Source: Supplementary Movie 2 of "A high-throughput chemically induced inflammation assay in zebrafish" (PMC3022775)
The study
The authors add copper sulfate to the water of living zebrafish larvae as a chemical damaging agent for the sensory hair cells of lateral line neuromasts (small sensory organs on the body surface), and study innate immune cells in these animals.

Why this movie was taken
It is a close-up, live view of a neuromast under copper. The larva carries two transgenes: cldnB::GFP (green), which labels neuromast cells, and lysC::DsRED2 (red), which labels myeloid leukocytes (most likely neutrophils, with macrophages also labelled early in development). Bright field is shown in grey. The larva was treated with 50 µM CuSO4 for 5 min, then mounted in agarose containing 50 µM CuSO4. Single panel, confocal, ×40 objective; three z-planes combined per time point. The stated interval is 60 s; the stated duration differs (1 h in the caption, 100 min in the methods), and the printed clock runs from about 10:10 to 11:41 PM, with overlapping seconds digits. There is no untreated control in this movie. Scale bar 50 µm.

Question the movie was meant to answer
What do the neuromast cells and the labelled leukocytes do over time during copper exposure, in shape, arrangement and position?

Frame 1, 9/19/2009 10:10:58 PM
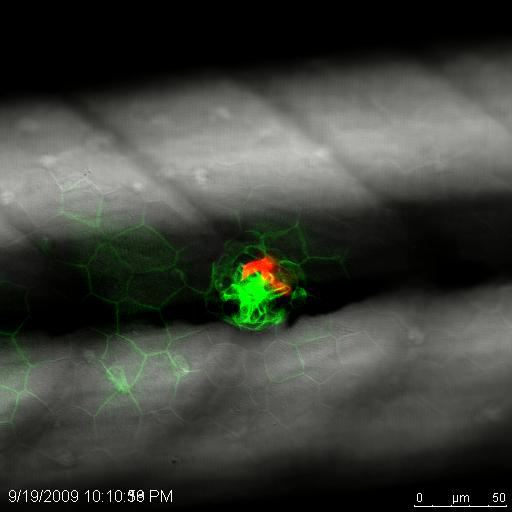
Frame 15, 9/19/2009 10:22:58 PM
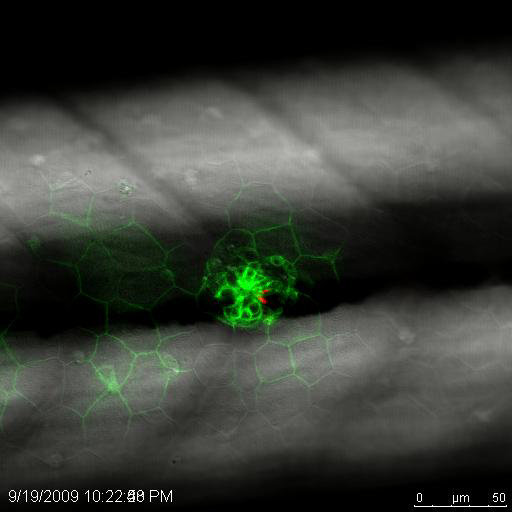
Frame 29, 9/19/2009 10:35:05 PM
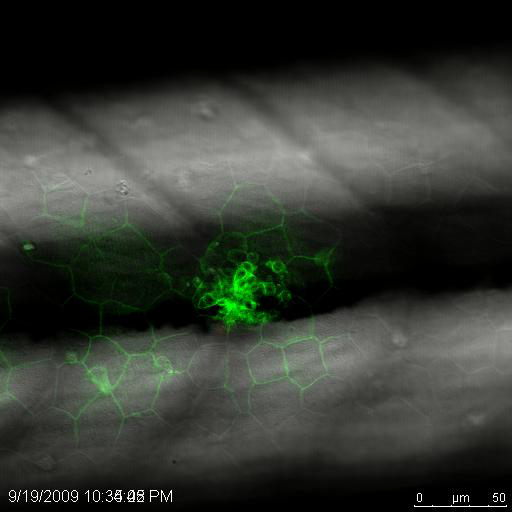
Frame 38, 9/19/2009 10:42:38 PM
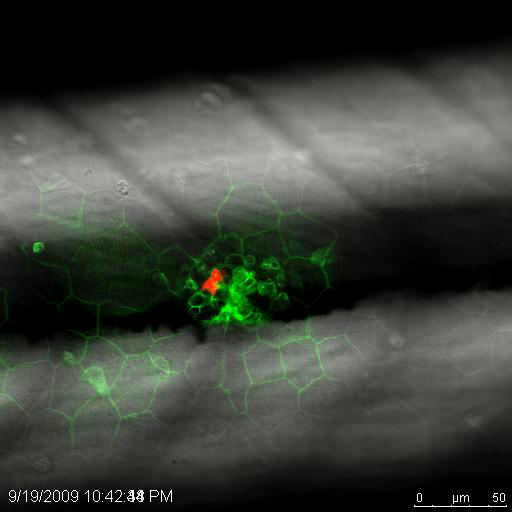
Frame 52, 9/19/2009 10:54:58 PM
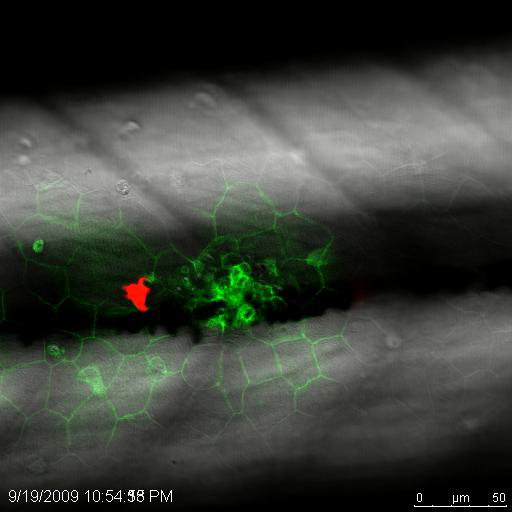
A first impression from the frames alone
Solitary skin cells compact one at a time, with a GFP burst in some and no leukocyte beside them. Seen: a smooth, bright body turns granular between about frames 13 and 15. A second becomes compact at about frames 28-31 and is a bright ring by 37. A third brightens abruptly at about frame 43. All three stay in place to the end, and the skin junctions around them remain continuous. Inference: copper may be killing or extruding a sparse, copper-sensitive skin population such as ionocytes or solitary chemosensory cells, each with its own delay. A switch-like change in single cells fits individual collapse better than uniform focal drift. Identity and death are not shown.

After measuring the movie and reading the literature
Scattered skin cells change abruptly, one by one
In one fish larva filmed in copper, three isolated small bodies in the skin near a sense organ abruptly became compact or granular at different times and two of them shifted out of their place, but without an untreated film we cannot say that copper caused it.

No untreated movie, death dye, cell marker or full z-stack is available, so neither copper as cause, nor death, nor identity can be tested here. What follows is one larva, and a second larva filmed differently.

Three of three bodies named by the first reader change abruptly. One, over the dorsal muscle, flares faintly green and becomes granular at frames 12-15. The second changes texture in one frame (28 to 29), the pair in which the whole picture changes least, then shifts about 8 µm and leaves a faint green ghost. The third jumps in brightness at 42-44 and shifts about 10 µm. The claim that all stay in place is therefore wrong for two of three. The skin around them moved only 0.4 and 2.1 pixels while they moved 15 and 18, so drift of the field does not carry them. Both brightened slowly beforehand, which focus could contribute to. One further dorsal body is probable and two are doubtful.

The lack of a leukocyte beside them is true but uninformative. Random skin points equally far from the organ were almost never near one either. I withdraw the idea that leukocytes ignore these cells.

In the paper's other movie, also in copper, a dye that gathers in mitochondria marks scattered skin cells. All 111 selected spots fell below half brightness, as did all 90 that were stationary at the start, at times that neighbours did not share. This fits separate failure of single cells. Yet only 47 of those 90 losses were quick and 24 were slow, and dye loss can mean lost membrane potential, bleaching or light damage. Nothing proves that these are the same cells as the three bodies.

The best reading, at about 60%, is that a sparse skin cell type fails under copper and some cells are pushed out. Ionocytes are the likeliest identity because of the dye and the dense labelling over the yolk extension; the authors call the dyed cells chemosensory. Shedding caused by mounting or light remains open.

The source text, Figs 1, 2 and 5 and Additional files 1 and 4-7 do not report it. The nearest paper opened, PMC11528218, labels stationary skin ionocytes with a mitochondrial dye in the same type of line and films neuromast-ionocyte death in mutants, without copper. Skin extrusion is known in other settings. What is left as new is small: the timing and displacement of single solitary skin bodies during copper exposure. An ionocyte reporter with a death dye, with and without copper, would settle it.

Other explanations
(1) Normal or mounting/light-induced shedding, not copper: about 25%. For: agarose, laser, no control. Against: nothing measured here excludes it. 
(2) Focus drift: about 10%. For: slow field drift, slow GFP rises. Against: body 2 flips in the quietest frame pair; two bodies move while surrounding skin moves 0.4 and 2.1 px. 
(3) On identity, solitary chemosensory or Merkel-like cells: about 35%. For: authors' legend for the dyed cells. Against: yolk-extension density. 
(4) Neuromast cells or leukocytes that arrived: about 3%. Against: faint bodies already at the sites, no red there. 
(5) Rounding keratinocyte: about 2%. Against: bodies much smaller than neighbours, never re-spread.

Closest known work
PMC3022775 (source, opened): same movies; neuromast damage and leukocytes only. 
Nearest known paper opened: PMC11528218 (passages). Same: cldnb:lynEGFP larvae, mature skin ionocytes labelled by a mitochondrial dye, non-motile; death of neuromast ionocytes filmed in dll4 mutants. Differs: no copper, no skin-ionocyte loss or displacement in the passages. 
PMC8496789 (opened, passages): live rounding and extrusion in larval skin. Differs: periderm cells, genetic cause, cascade to neighbours. 
PMC7911020 (opened): copper assay, no relevant passage. 
Abstracts only: PMC4073274, PMC6459544, PMC9789251. 
Left as possibly new: timing of single solitary skin bodies during copper exposure. That copper harms fish ionocytes is recalled from memory, not opened; ten searches found no timed single-cell account, which is weak evidence of absence.

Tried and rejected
Withdrawn: 'leukocytes ignore these deaths' - random skin points are just as far from red cells. Withdrawn: 'about six events' - only three are secure, a fourth probable. Weakened: 'switch-like' for Movie 1, where 24 of 90 losses are slow. Rejected as explanations of the steps: field jump, repeated or spliced frames, whole-field motion. Cell-to-cell spread: not found. Unresolved: GFP 'burst' - integrated signal rises about 1.4-fold in body 3 (42-44) and about 1.8-fold in body 2 (34-37), inseparable from rising into the three imaged planes. The whole-field step search also gave many neuromast and some edge hits not followed up.

